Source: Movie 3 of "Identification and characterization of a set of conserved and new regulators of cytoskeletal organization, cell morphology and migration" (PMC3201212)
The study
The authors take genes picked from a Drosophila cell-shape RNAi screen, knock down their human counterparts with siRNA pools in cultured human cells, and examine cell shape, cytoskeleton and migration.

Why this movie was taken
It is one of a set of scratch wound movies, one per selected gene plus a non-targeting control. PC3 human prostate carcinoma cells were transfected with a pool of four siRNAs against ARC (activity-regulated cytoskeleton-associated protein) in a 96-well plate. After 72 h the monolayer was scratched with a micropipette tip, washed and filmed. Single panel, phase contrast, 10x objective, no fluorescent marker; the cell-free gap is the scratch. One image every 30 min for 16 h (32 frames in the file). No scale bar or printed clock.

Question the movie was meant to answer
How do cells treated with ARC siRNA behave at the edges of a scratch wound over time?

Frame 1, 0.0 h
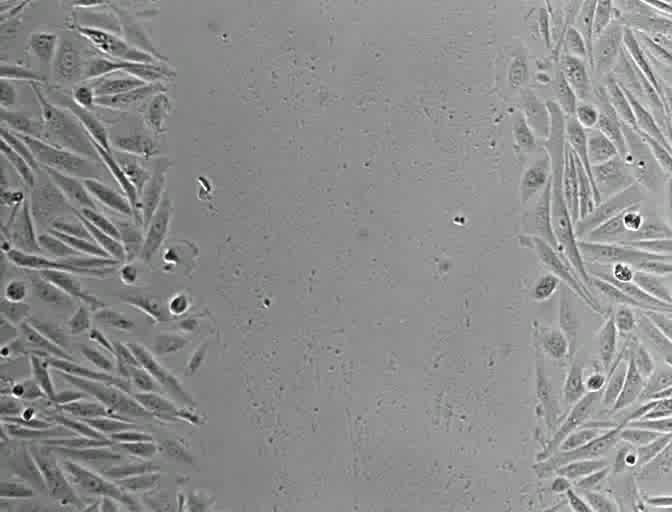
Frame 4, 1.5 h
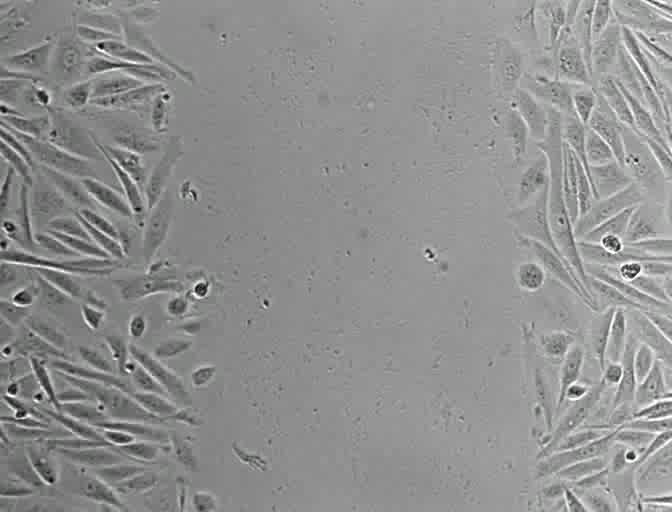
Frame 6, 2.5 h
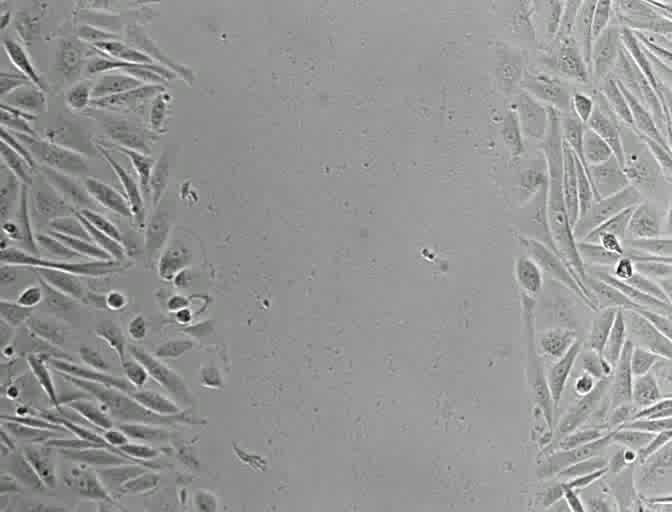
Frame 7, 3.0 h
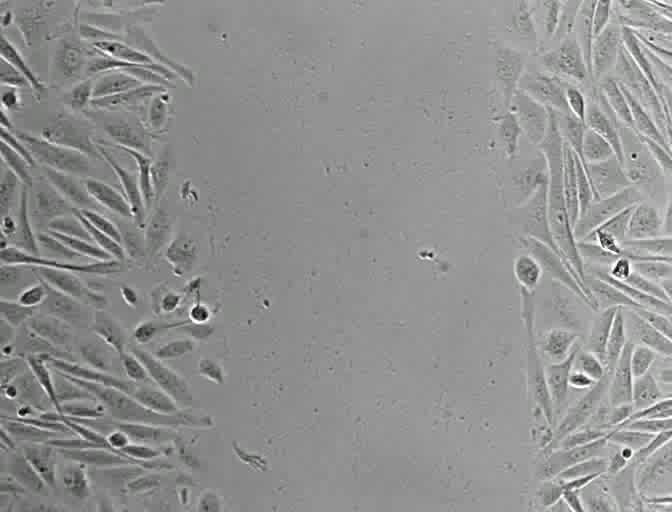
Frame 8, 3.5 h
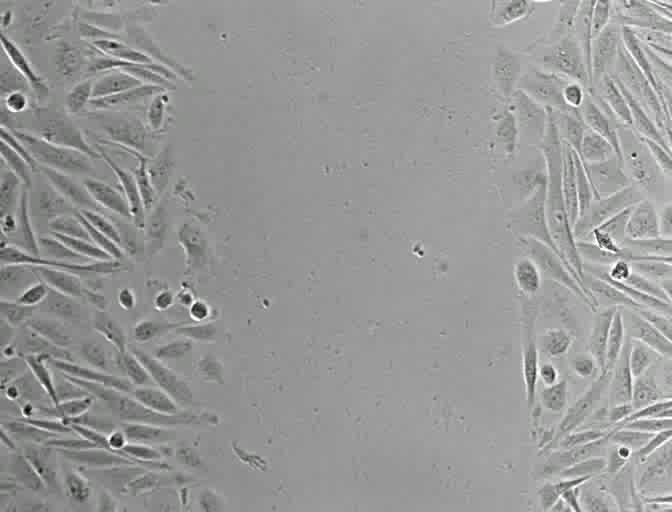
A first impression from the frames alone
Right-margin cells turn to lie along the wound during the movie. Seen: edge cells on the right lengthen parallel to the gap and line up end to end, clearest from about 7 to 15 h, while cells a few rows back keep mixed directions. My summary measurement had right-edge alignment rising from about 0.3 to about 0.7 near 11 h, with the deeper sheet near 0.1 and no such rise in the control. Known: cells at a wound usually turn their protrusions toward free space. Inference: the cells can protrude and elongate, but their axis is set along the edge. Weak gap-facing polarity, tension along the edge, or a physical rim left by the scratch could each cause this.

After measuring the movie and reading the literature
Wound-edge cells briefly line up along the gap
In one scratch-wound movie labelled ARC knockdown, a few outermost cells on one side stretch along the wound edge for about four hours and then largely lose that arrangement; 9 of 10 knockdown margins measured, this one included, show some net turning of edge cells in that direction, so it is not special to ARC.

What could not be tested comes first: there is one field per gene, no replicate, no barrier-made gap and no marker of polarity or tension. Cause is therefore inference throughout.

PC3 cells are spindle-shaped, so the axis of the first row shows whether cells head into a scratch or lie along it. In the movie captioned ARC siRNA, right-edge alignment holds near 0.35 for 8 h, rises to about 0.75 between 8 and 11.5 h, then falls to 0.42 over the last 2 h, while the row behind stays near zero. Changes of scale, band and weighting keep this shape, and cutting a margin through deeper sheet does not produce it.

The description needs narrowing. The alignment is transient, 0.23 in the last frame, and the early and late bootstrap ranges overlap. It rests on few cells: two or three spindles across one bay and two cells at the top. The left margin of the same wound also turns, from -0.25 to +0.17. A level above 0.5 occurs on 1 of 12 margins.

The direction of change is not special to ARC. It rises on 9 of 10 knockdown margins, one of them within jitter, and on neither of two control margins beyond jitter. Yet an end-to-end chain forms on the control's right margin for some hours.

My reading, at about even odds, is that attached spindle cells at a margin that advances little settle along the free border. ARC right advanced least of all (27 px against 77 and 97 px in control), and across 12 margins less advance goes with a larger rise (rho about -0.65, worked by hand). Several results oppose it. Final level hardly follows advance (rho about -0.17). FAM40B left advanced most yet rose. ZRANB1 right fell. FMNL3 right was slow but stayed pointed at the gap. Chance sampling of a few cells is the main rival. An ARC-specific actin cue fits the paper's peripheral actin bundles, but ZRANB1, with the same reported actin change, ends at -0.55 on one margin.

The paper reports inhibited closure and failure to detach; I found no report of orientation. Its Figure 3 ARC row appears to be this margin rotated, with some edge-parallel cells, uncommented. The nearest paper opened shows fibroblasts lying and moving along a wound edge in 3D tissue; parallel cytoskeleton at concave epithelial edges is also known. What remains is a small, transient, weakly sampled case of a known behaviour. Replicate wells matched for starting order and closure speed would decide whether ARC adds anything.

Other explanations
1. Chance sampling of a few cells in one field (about 27%). For: two to five cells carry the peak, it reverses, early and late ranges overlap. Against: a smaller rise on most knockdown margins.
2. ARC-specific cue, such as peripheral actin bundles or edge tension (about 12%). For: the paper reports stress fibres and strong peripheral F-actin bundles; highest level of 12 margins. Against: ZRANB1, with the same reported actin change, ends at -0.55 on one of two margins; rises also occur in FMNL3, FAM40B and LIMD1. No marker here, so mechanism is untested.
3. Physical rim or groove from the scratch (about 6%). Not directly testable. Against: the line is remade by different cells a little gapward, and fades.
4. Outline bias, because the outer row defines the mask (about 5%). Against: it should act equally early and late; inner band and surrogate cuts do not reproduce it. Surrogates do not mimic cell-shaped outlines, so it is not fully excluded.

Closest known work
Nearest opened: PMC4799373 (passages): fibroblasts in 3D collagen microtissue align with and migrate along the wound edge, dependent on contractility. Same: mesenchymal-type cells tangential at a wound edge. Differs: 3D tissue, closing gap.
PMC12527913 (passages opened): at concave epithelial edges microtubules and adhesions lie parallel and closure is purse-string-like. Differs: cohesive MDCK sheet, intracellular markers.
PMC8767198 (passages opened): model that assumes tangential spindle-cell alignment at a boundary. Differs: confined domain.
PMC8478414 (search abstract only): weakly motile fibroblast monolayers align radially at the boundary - a counter-example to slow cells lying parallel.
PMC6276190 (search abstract only): FAM40A/B and endothelial contractility.
Left as new: only that it is visible, transiently, in flat PC3 scratch wounds in this dataset. No ARC wound-edge orientation paper came up in one search.

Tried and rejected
First mask caught debris and was replaced. One run gave no output and was redone on ten frames per movie. Rejected: a right-margin-only effect, lasting alignment to 15 h, complete absence in the control. Not supported: advance as predictor of final alignment level (rho about -0.17, by hand). Unlikely but not fully excluded: outline artefact. Not done: single-cell segmentation, blind scoring, edge curvature, FNBP3 and FAM40A movies.

